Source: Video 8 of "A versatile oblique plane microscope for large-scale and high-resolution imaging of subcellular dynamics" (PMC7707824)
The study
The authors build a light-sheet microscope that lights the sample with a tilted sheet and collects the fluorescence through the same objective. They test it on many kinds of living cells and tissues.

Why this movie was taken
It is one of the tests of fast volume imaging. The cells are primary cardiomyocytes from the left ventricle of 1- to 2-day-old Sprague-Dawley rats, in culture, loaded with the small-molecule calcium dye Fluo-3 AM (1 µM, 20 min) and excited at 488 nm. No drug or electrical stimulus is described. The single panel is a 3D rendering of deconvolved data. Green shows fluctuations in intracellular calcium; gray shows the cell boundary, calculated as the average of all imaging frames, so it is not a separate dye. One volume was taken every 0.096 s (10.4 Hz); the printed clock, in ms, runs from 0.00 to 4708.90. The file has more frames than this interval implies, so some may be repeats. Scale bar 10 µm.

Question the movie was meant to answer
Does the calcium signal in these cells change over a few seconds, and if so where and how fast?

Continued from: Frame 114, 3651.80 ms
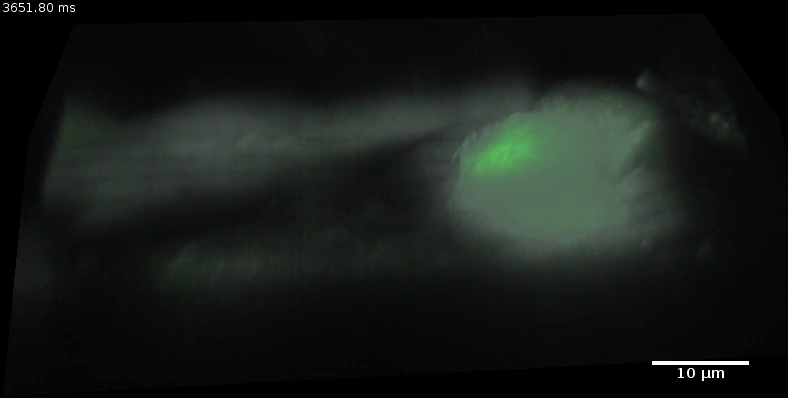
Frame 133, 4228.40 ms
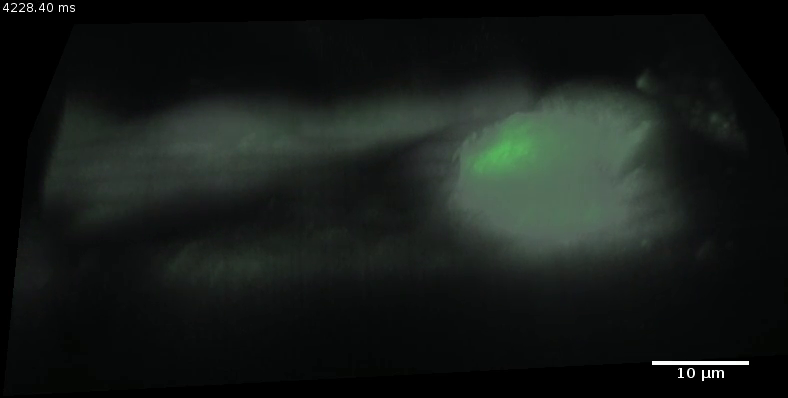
Both cells stay in the quiet phase, with only weak local releases that fail to become waves. In the elongated cell, Fluo-3 rises faintly on the upper flank at 3844 ms, then over about 3 µm in the tapered end about 3-4 µm away at 3940 ms. By 4036 ms a second spot lies about 5 µm closer to the cell body, and all are gone at 4132 ms. A few ryanodine-receptor clusters probably fired in turn, perhaps recruiting near neighbours before SERCA and diffusion brought calcium down. Another faint spot appears on the lower flank near the far end at 4132 ms, about 2 µm from the 3267 ms release there, and has mostly faded one volume later; it is too far away to be the same front.

About 3 s have passed since the large wave, yet this end of the cell carried that wave only about 0.7 s after an earlier local release. Slow refilling alone therefore explains the quiet poorly; calcium lost through the sodium-calcium exchanger, or too few clusters firing together, may matter.

The lower neighbour's faint rise fades without spreading, so it was no wave. The rounded cell's patch stays in place and goes on dimming slowly with the surrounding cell, as bleaching would predict.

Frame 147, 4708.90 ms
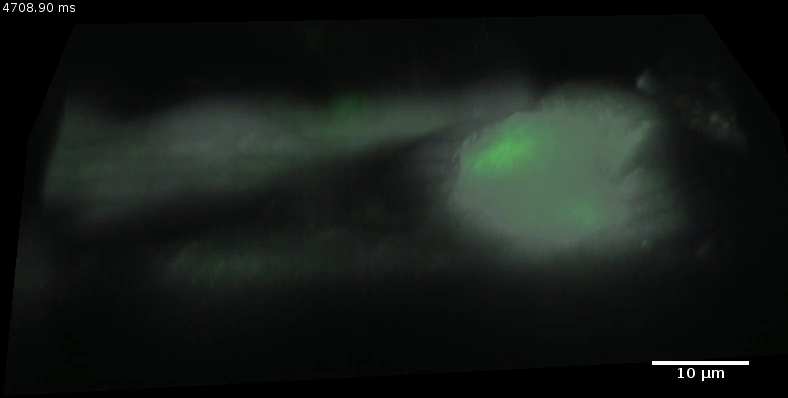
Local calcium release picks up again in both cells as the recording ends, but neither has started another whole-cell wave. In the rounded cell, Fluo-3 brightens at 4517 ms in a spot about 4 µm across, low in the interior and away from the elongated cell. One volume later it is a fainter glow about 6 µm wide, shifted some 2 µm toward the cell's middle, and it is almost gone by 4709 ms. Clusters firing briefly and then failing would look like this, as would calcium diffusing, perhaps into the probable nucleus. A new 3 µm spot then appears about 3 µm from the first and 2 µm from the 3556 ms release. This repeated release strengthens the idea that sites in the wave's starting region are especially excitable.

In the elongated cell, calcium rises faintly in the thin end at 4517 ms and persists there one volume later, when the cytoplasm toward the far end also brightens slightly. By 4709 ms a spot 4-5 µm wide lies on the upper flank, about 9 µm closer to the cell body. One front would have had to cover that gap at about 90 µm/s, faster than this cell's own wave, so separate releases are likelier. This spot coincides with earlier ones at 192 and 3844 ms, suggesting another recurrent site. The patch remains fixed.

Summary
These neonatal rat cardiomyocytes release stored calcium through ryanodine receptors, and calcium from one cluster can trigger the next. SERCA then refills the store and the sodium-calcium exchanger expels some calcium; this machinery is known from other work, and Fluo-3 shows only the resulting calcium changes. After a few brief local spots, calcium rose at 480 ms in the margin beside the rounded cell and by 577-673 ms in the elongated cell's tapered end, where it failed. A second release, at the elongated cell's far end, became a wave that crossed the body at roughly 50-80 µm/s, reached the tapered end by 1153 ms, slowed to about 20 µm/s in the thin end and died by about 1540 ms. The rounded cell began releasing calcium inside at about 1345-1442 ms, hesitated, then filled nearly all its main body between 1634 and 1826 ms and had largely cleared by 2210 ms. Calcium then rose along the thin end at 2306 ms, but that front failed within about 400 ms. From about 2.8 s until 4709 ms, only small local releases appeared. One bright patch in the rounded cell never moved; it faded to less than half its starting signal alongside the resting cell around it, probably by bleaching.

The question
Yes: calcium changes within seconds, and the movie answers where and how fast clearly at the level of whole waves. The elongated cell's wave fills the mid-body and tapered end at 1153 ms, and that cell is near baseline at 1826 ms, when the rounded cell is high. By 2210 ms calcium remains mainly in the lobe, the thin end and an oval. Fronts move at about 20-80 µm/s. Cytoplasm reached by a wave loses half its signal in about 120-220 ms in most places. The answer is partial for brief sparks, which one volume per 96 ms undersamples, and for triggers. Fluo-3 brightness gives no absolute concentration, and the rounded cell's resting signal halves, so late and early amplitudes are not directly comparable.

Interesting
1. In both cells an oval about 10 µm long stays bright after nearby cytoplasm dims. Its half-decay is about 300 ms in the elongated cell and 340-430 ms in the rounded one, roughly twice that of cytoplasm. Rat ventricular nuclei show a similar ratio elsewhere (PMC6373492), so these are probably nuclei draining slowly, which could prolong calcium-dependent gene signals. Confidence is moderate; a DNA dye and a nucleus-targeted calcium sensor would test it.

2. Local release recurs at a few places without making a wave: one site in the thin end at 2306, 2787 and 3364 ms, one on the upper flank at 192, 3844 and 4709 ms, and a region of the rounded cell at 3556, 4517 and 4709 ms. Recurring spark sites are known in rat myocytes (PMC10205181). Receptors can apparently fire again within about 0.5 s, so store content and the number of clusters firing together may decide whether a wave starts. Confidence is low to moderate; imaging store calcium, or sensitising receptors with low-dose caffeine, would test it.

3. Twice, release in the margin or lobe beside the rounded cell comes before release in the thin end (480 then 577 ms; 1922-2018 then 2306 ms). This could be gap-junction handoff, independent firing, or shared cytoplasm, and the second time the thin-end signal ran about 2.5 µm to the side of the first wave's path. Confidence in handoff is low; a membrane dye, gap-junction block and many repeated waves would separate these.

